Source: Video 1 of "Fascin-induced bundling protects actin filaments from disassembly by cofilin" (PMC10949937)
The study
The authors use purified proteins, without cells, to test how crosslinking of actin filaments by the bundling protein fascin affects the activity of ADF/cofilin, a family of proteins that binds and severs filaments.

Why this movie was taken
It is the with-fascin condition of an open-chamber assay; a separate movie shows filaments without fascin. Rabbit muscle actin (10% Alexa488-labelled, yellow) grows from spectrin-actin seeds anchored on the glass, in buffer with 0.2% methylcellulose, which keeps filaments near the surface. Labels in the first frame read 1 µM actin and 200 nM fascin (human fascin-1, unlabelled). Filaments are aged 15 min, then exposed to 80 nM mCherry-cofilin1 (mouse, blue), 0.15 µM actin and 200 nM fascin, as labelled in the last frame. Single panel, TIRF, one image every 10 s. The printed clock reads 0 s in the first frame and 790 s in the last; it may restart when the solution changes. Scale bar 20 µm.

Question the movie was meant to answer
How do actin filaments in the presence of fascin look over time, before and after cofilin is added, and where does cofilin signal appear, if at all?

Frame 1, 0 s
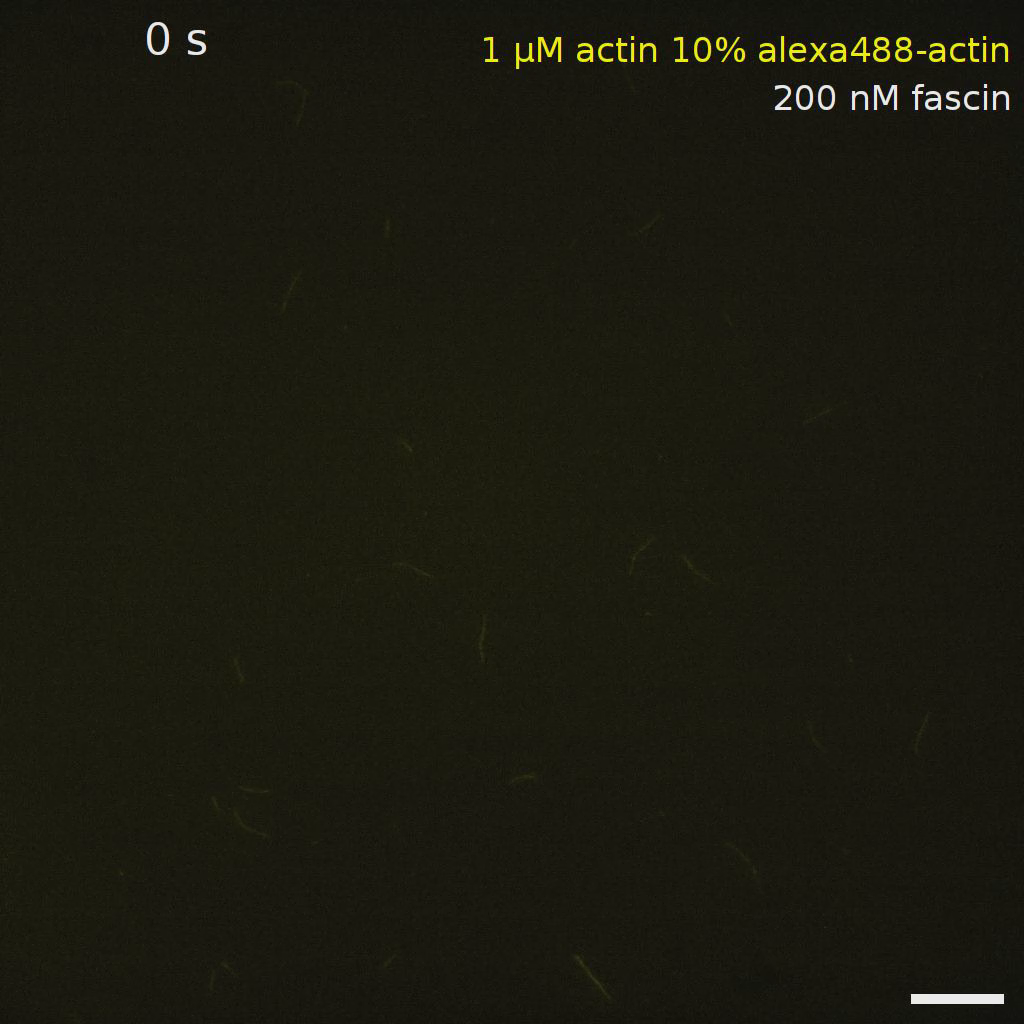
This is a reconstituted actin system in which two proteins will act on the same filaments. Spectrin-actin seeds anchored to the glass leave barbed ends free to take up actin monomers, while methylcellulose keeps the growing filaments near the surface, where their Alexa488-actin is visible. Fascin, unlabelled here, is known to bind single filaments weakly and briefly, but when neighbours lie side by side it crosslinks them into tight, parallel, polarity-matched bundles. Cofilin prefers aged, ADP-rich filaments. It binds cooperatively in domains that shorten the filament's helical twist, and severing occurs mainly at domain boundaries. The 15 min of ageing gives most subunits time to release phosphate, so the test is whether fascin-crosslinked actin still lets cofilin bind and sever.

For now the system is in early elongation. The filaments are sparse, short and slightly curved, mostly under about 12 µm long, and dim against the haze of labelled monomer. At 1 µM actin, barbed ends typically add about 1.5 µm per minute, so the longest probably began growing several minutes before clock zero. Most are too far apart to touch, so fascin has few partners to link. I see no clear bundle, although a few filaments lie close together. Cofilin is not yet listed.

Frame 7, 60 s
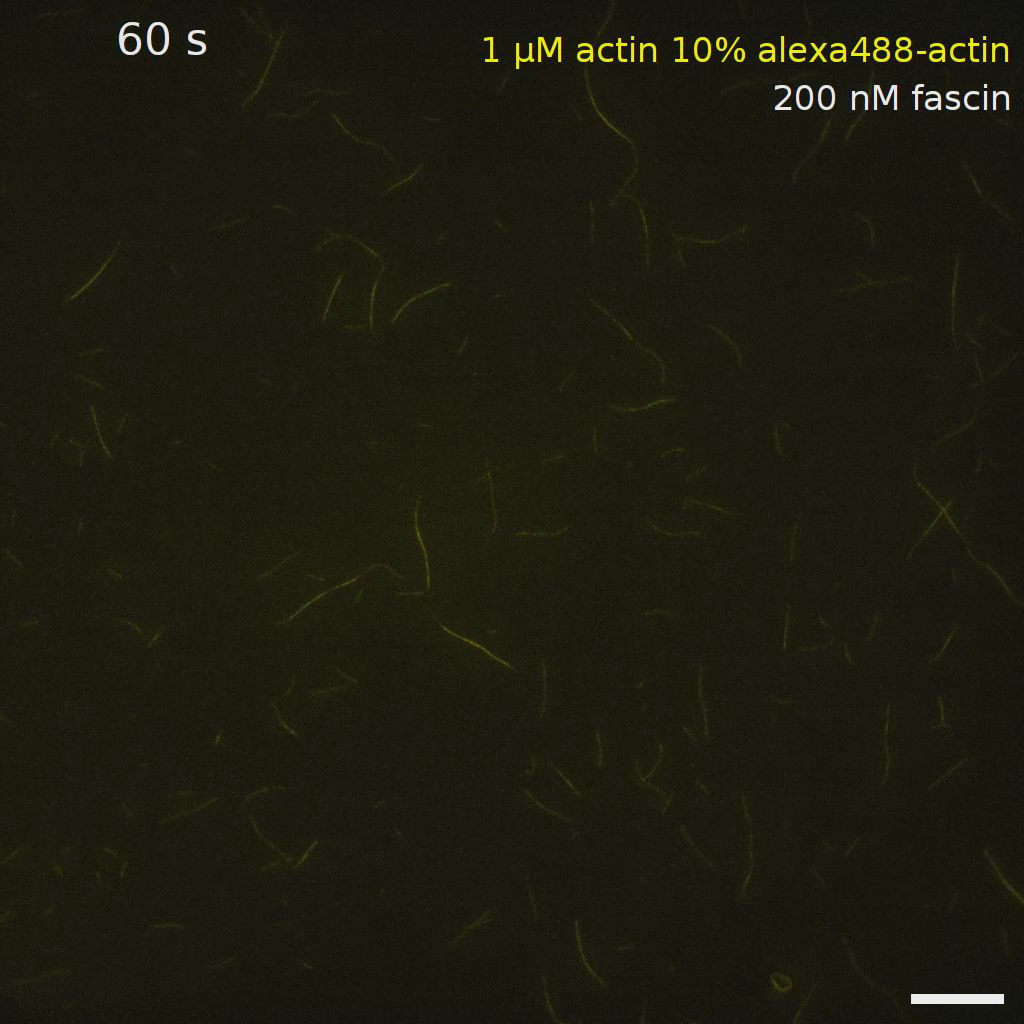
The surface is filling with actin faster than elongation alone can explain. Within a minute the few visible filaments become roughly a hundred or more, some tens of micrometres long, whereas barbed ends at 1 µM actin should add only about 1.5 µm in that time. Most of the new length was therefore probably polymerized already, and methylcellulose crowding is pressing it down into the TIRF layer. Many filaments also shift or swing between images, so they are tethered loosely or not at all; my earlier picture of filaments growing mainly in place from anchored seeds was too simple.

Higher density gives fascin its first partners. Several filaments now lie close together, and some segments near the centre are clearly brighter than their neighbours, which may be two or more filaments zippered by fascin, although illumination is also stronger there. Elsewhere filaments cross as an X without aligning, so bundling is at most beginning. A small closed loop near the lower edge may be a bent filament or bundle. Cofilin is still not listed.

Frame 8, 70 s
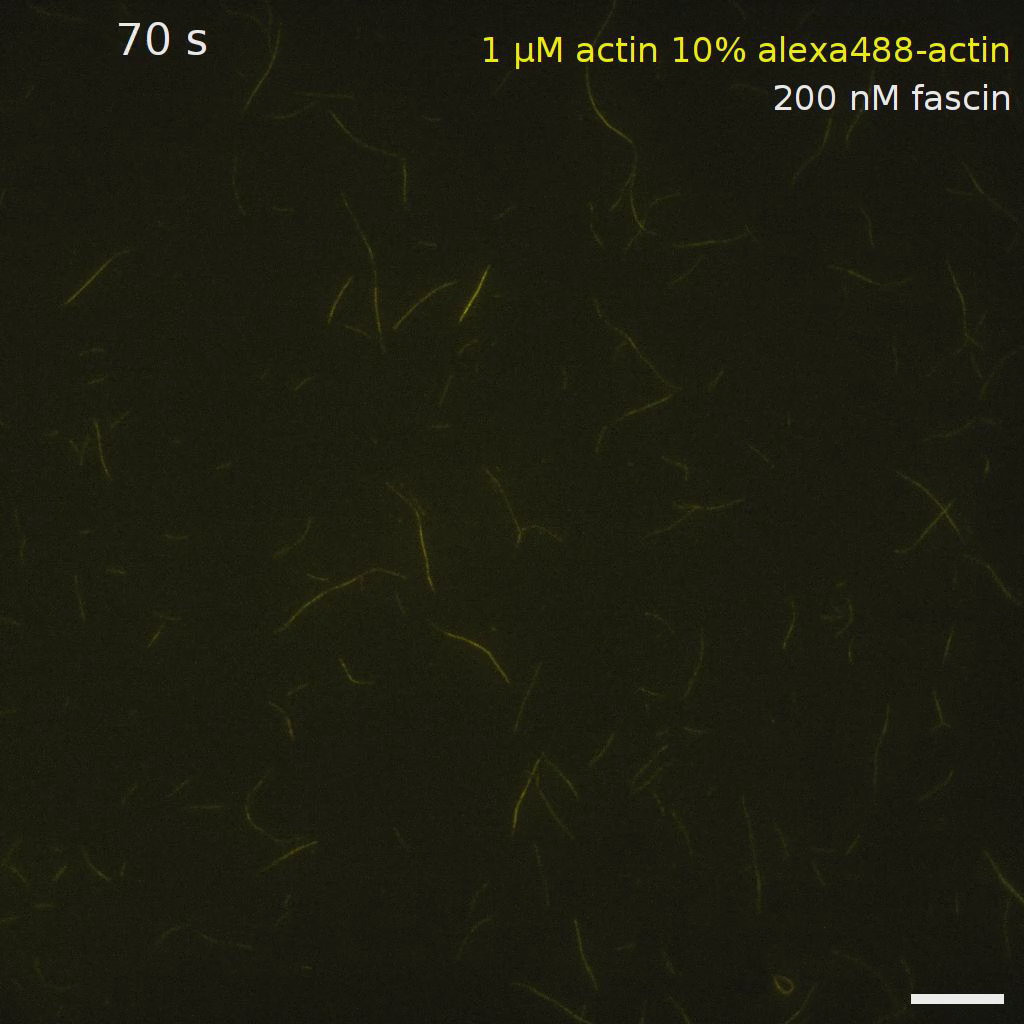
Actin is still being delivered to the surface as ready-made polymer, and some of it probably arrives already paired. A straight, bright rod over 10 µm long appears beside the upper group of filaments within 10 s, when barbed-end growth should add only about 0.25 µm. It outshines filaments right next to it, so uneven illumination cannot explain the difference. Two or more fascin-linked filaments is the likely reading, though one lying closer to the glass would also look brighter.

Other contacts remain loose. Right of centre, two filaments that were apart now meet at their ends in a V, touching but not zippering; fascin needs near-parallel alignment to link them along their length. The brighter central filament has shed the kinked foot at its lower end and now shows a thin, dim upper tail, as expected if two filaments overlap only partway. The bright filament below it has bent, so any bundle there is thin and flexible.

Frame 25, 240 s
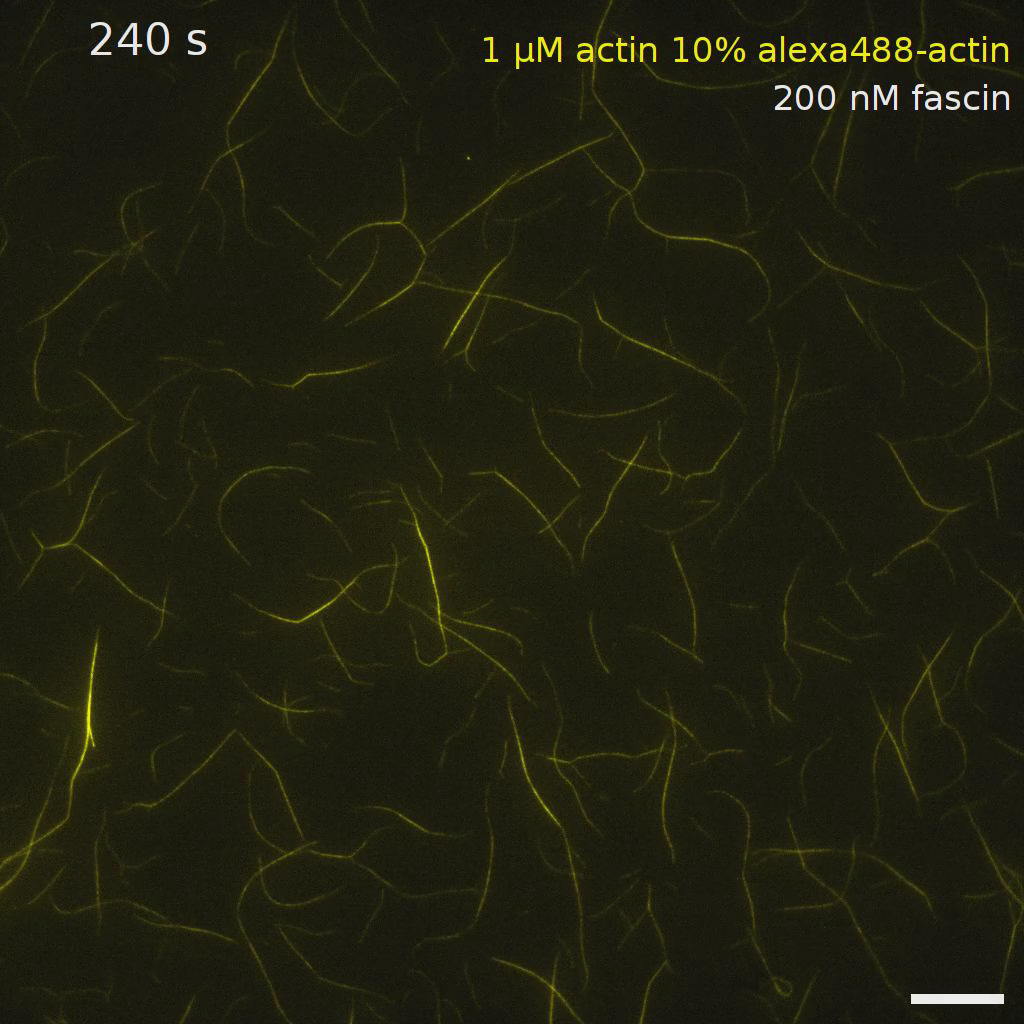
Fascin now appears to be joining filaments into branching bundles, while actin keeps arriving and probably elongating. Many contacts have become three-way junctions, with two filaments bending to share one stem, notably in the upper centre and at the left edge. That is what zippering should look like: crosslinking pulls neighbours together until bending stiffness resists. Plain X crossings persist, as expected where the angle or polarity is wrong for fascin, so not every contact is a bundle.

Bundles thicken in steps, and one step is caught in the act. At 220 s a second strand with a hooked lower end has arrived beside the central filament; the two share their lower stem but still diverge above as a narrow Y. By 230 s the fork has closed and a single, much brighter strand remains, so the pair zips together over several micrometres within about 10 s, presumably through fascin crosslinks. Near the left edge, a rod more than 20 µm long, the brightest actin in view, appears between 180 and 190 s on the end of an existing strand, with a small fork at its base. Barbed-end growth could add only about 0.25 µm in that time, so it probably settled preassembled. Cofilin is still not listed.

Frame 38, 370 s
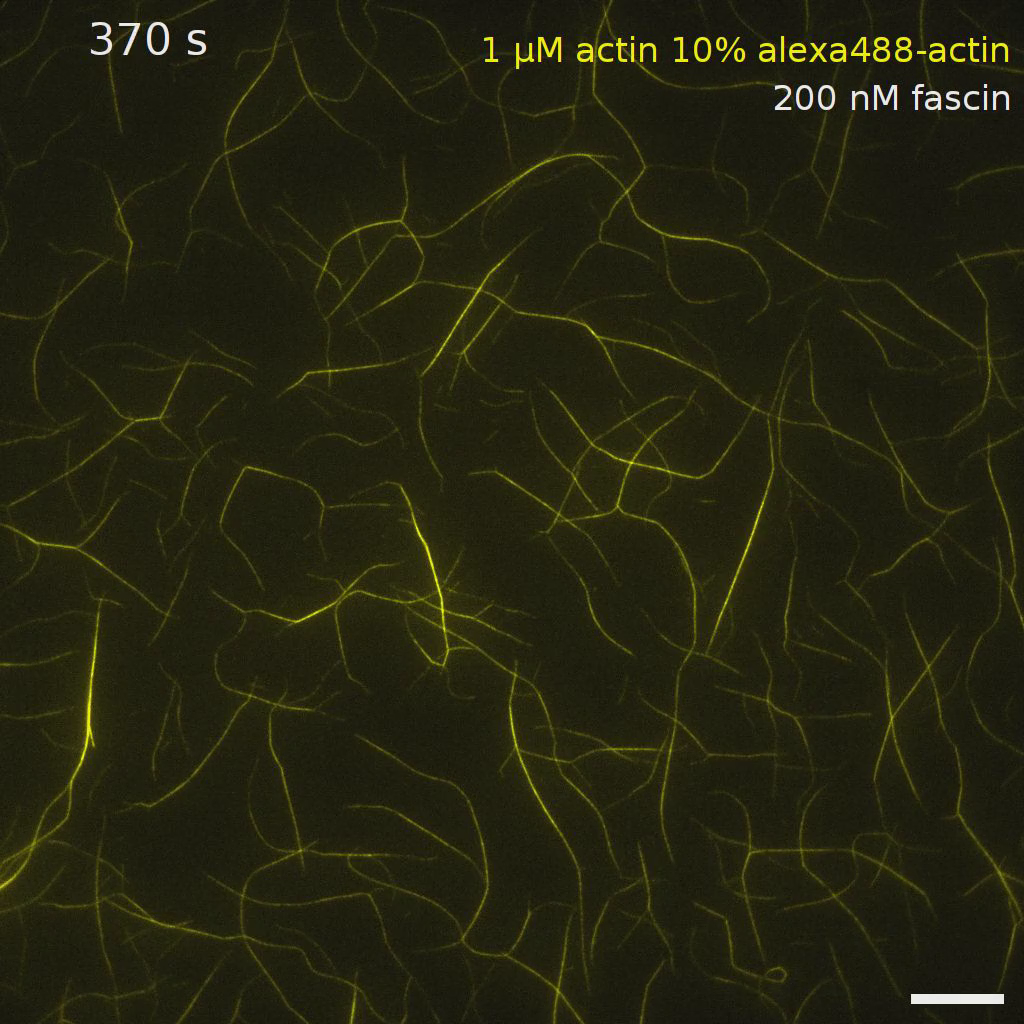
Fascin appears to be knitting separate filaments and small bundles into a connected network. Between 300 and 330 s, two strands above the centre that lay side by side merge into one continuous strand with a side branch. Right of centre, a straight strand bends toward a curved one over the same interval, closing the gap between them in a three-way junction that then holds. Elongation should add only about 3 µm over the whole 130 s, so capture and zippering of neighbours probably dominate these joins, with growth helping free ends reach partners.

Ready-made polymer still arrives: between 350 and 370 s a bright, straight rod about 40 µm long appears at the end of a dimmer filament, far too long to have grown there.

Zippering also seems to reshape strands. A smooth arc left of centre becomes a sharp corner with straighter sides, perhaps because bundled segments stiffen or neighbours pull. The brightest bundles largely hold their positions, suggesting lasting crosslinks or anchorage. Cofilin remains unlisted.

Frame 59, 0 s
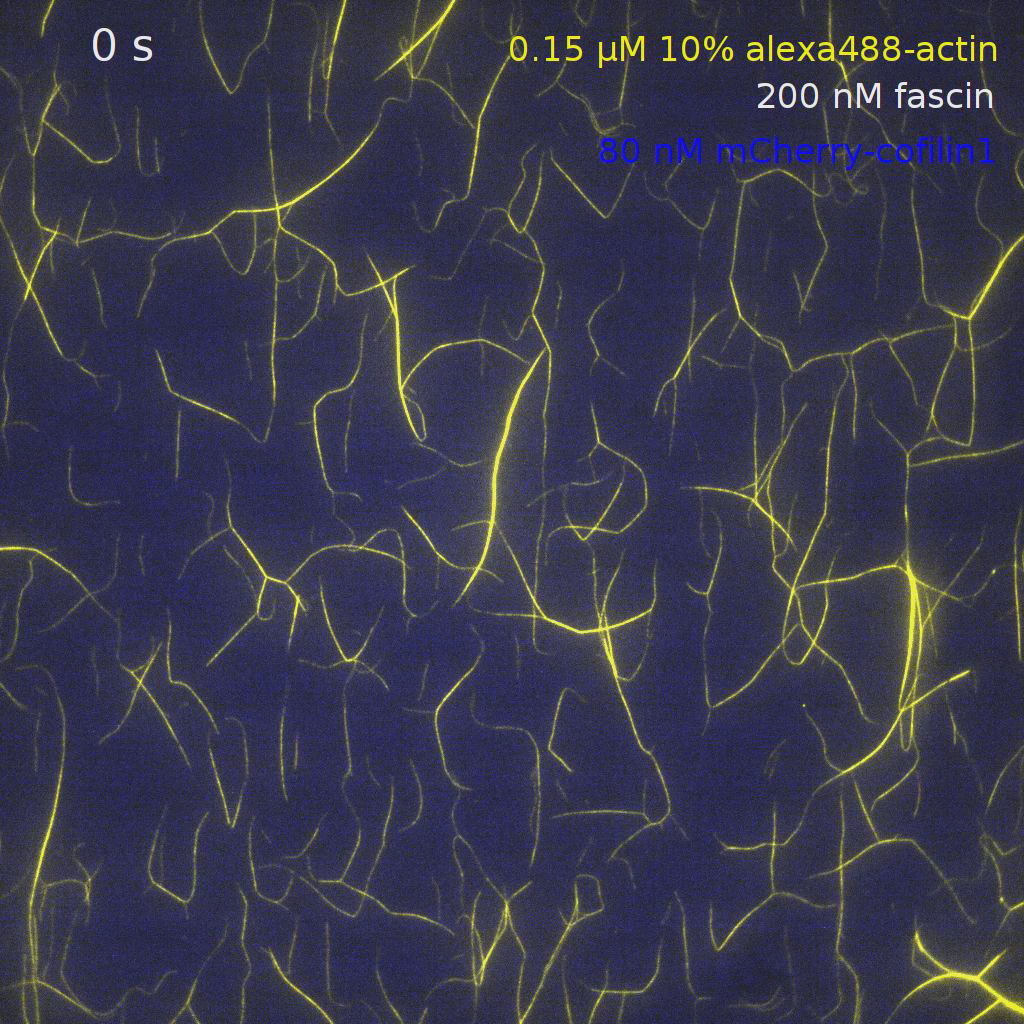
Fascin-crosslinked actin now meets cofilin for the first time, and cofilin has not yet visibly bound. The clock has restarted after 15 unimaged minutes at 0.15 µM actin, near the barbed-end critical concentration, so filaments should have changed length little while nearly all subunits became ADP-actin, cofilin's preferred substrate. mCherry-cofilin gives only an even haze, probably free protein in solution, with no domains along single filaments or bundles.

Bundling has apparently progressed during ageing. A few thick bundles, such as the long central one and the branched one at the lower right, far outshine thin filaments in the same field, a contrast that display scaling alone would not explain. Fascin has probably gathered more filaments into them, though I cannot match individual strands to those seen before.

Many thin filaments now run roughly parallel, and several bend into V or U shapes opening the same way. Flow during solution exchange probably combed them between anchor points. They remain unbundled, providing an internal comparison for cofilin binding.

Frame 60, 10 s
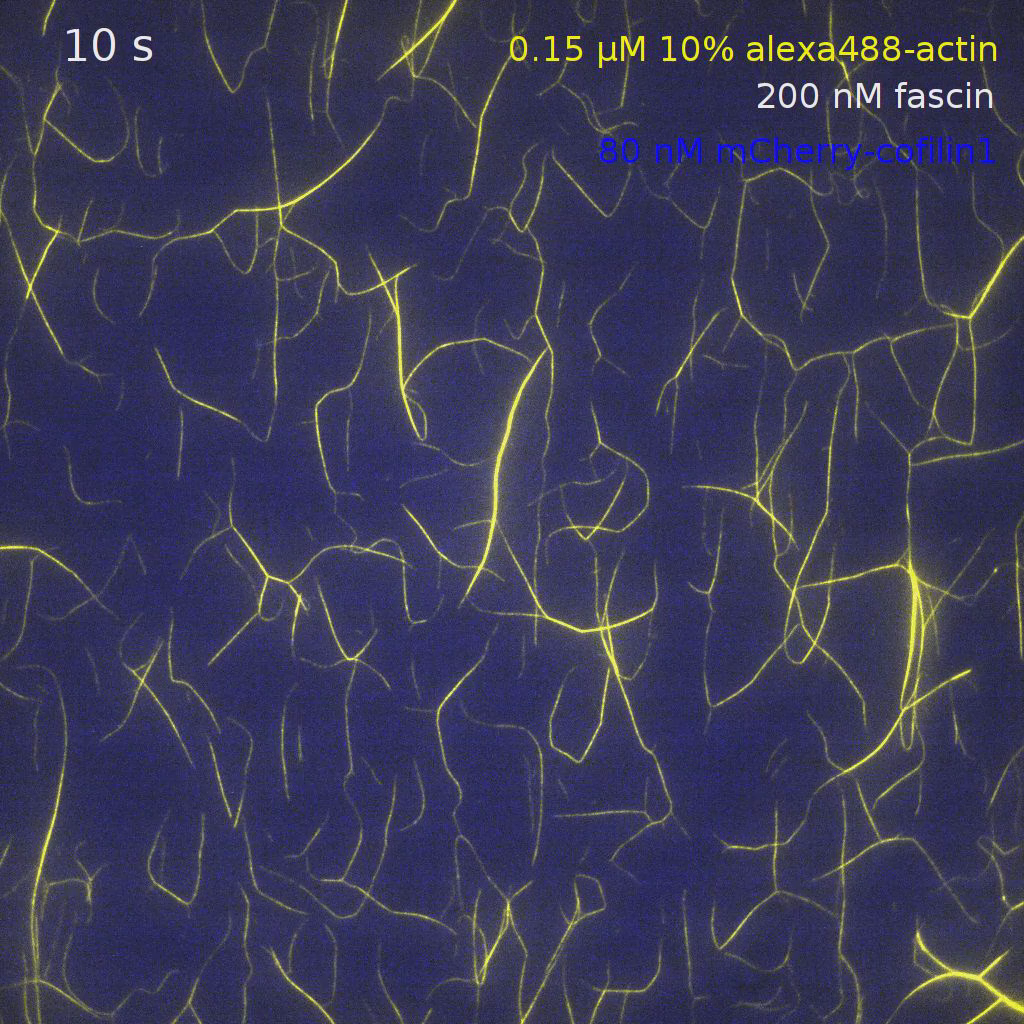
Cofilin has had only 10 s more with the aged filaments and still shows no binding. mCherry-cofilin remains an even haze, with no domains on thin filaments or thick bundles, and I see no clear break in either. That does not yet point to protection by fascin: the thin, apparently unbundled filaments are just as bare. Cofilin must first nucleate a domain, which is slow at tens of nanomolar in other assays, and a cluster of a few molecules would be lost in the haze of free protein.

The main change is mechanical. Just below the centre, a short bent filament gains a long second arm, becoming a deep V that reaches the fork of a neighbouring bundle. Near the critical concentration, growth cannot supply this, so a loose tail probably settled into the TIRF layer. Its tip may only touch the bundle. The thick bundles keep their shape and branch points, consistent with fascin crosslinks holding.

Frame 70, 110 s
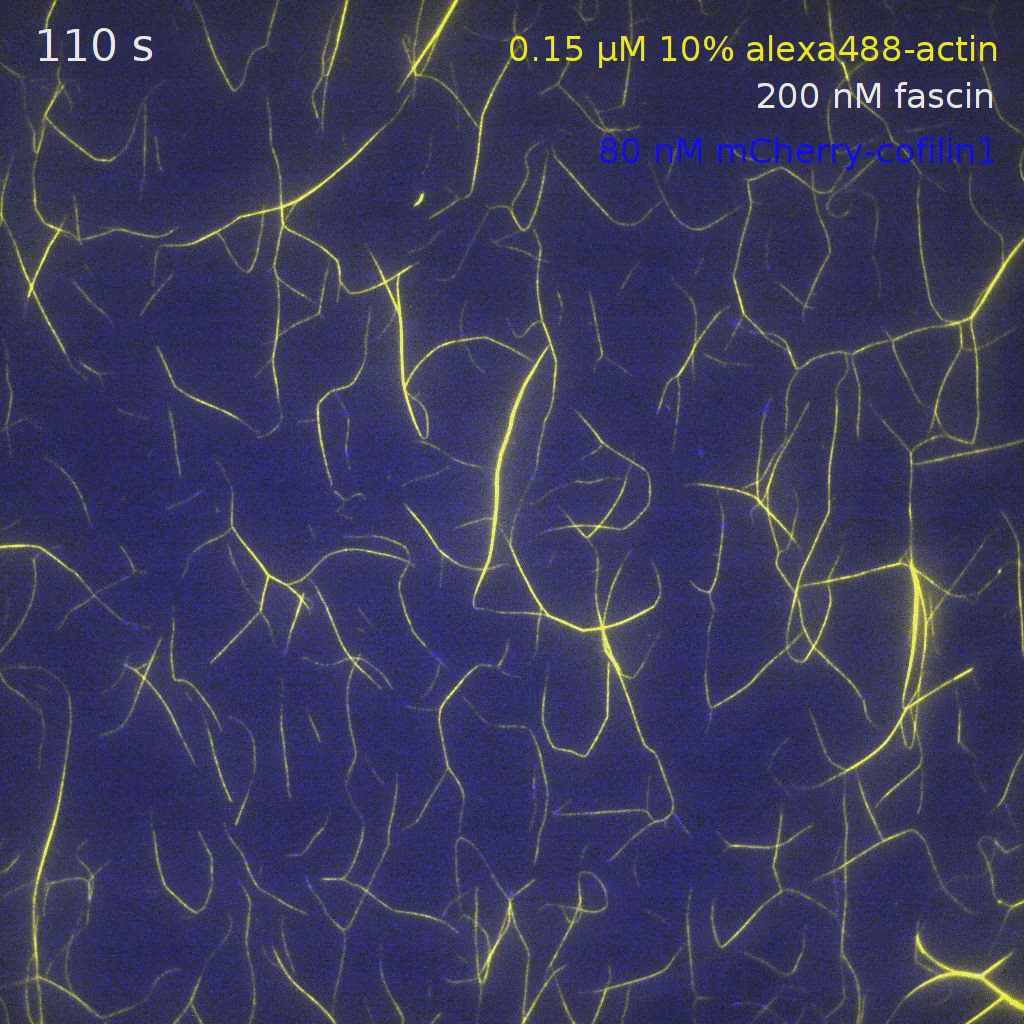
Cofilin has begun to nucleate on the aged filaments. The first faint mCherry patches stand out from the haze by about 50–60 s on two long, thin filaments below the centre, and stay on them to 110 s as the filaments sway, so this is bound protein. By 110 s short patches dot several other thin filaments. This lag and scatter fit rare nucleation followed by cooperative domain growth, although the free-cofilin haze is still rising, so part of the delay may be protein arriving at the surface.

The early rearrangements need no severing. A narrow V at lower left opens into two separate pieces within the first 30 s, before any bound cofilin is visible; at 10 s its tips cross like two ends, so two filaments probably just lost contact. A hooked filament left of the central bundle's lower end unbends by 50 s and reaches as far as before or farther, so its hook opened rather than being cut off. It is one of the two early binders, with cofilin near its free end.

The thick bundles keep their shafts and show no clear domains yet; their bright actin could hide weak signal. The central bundle's lower end swings onto a neighbouring strand, so contacts still form.

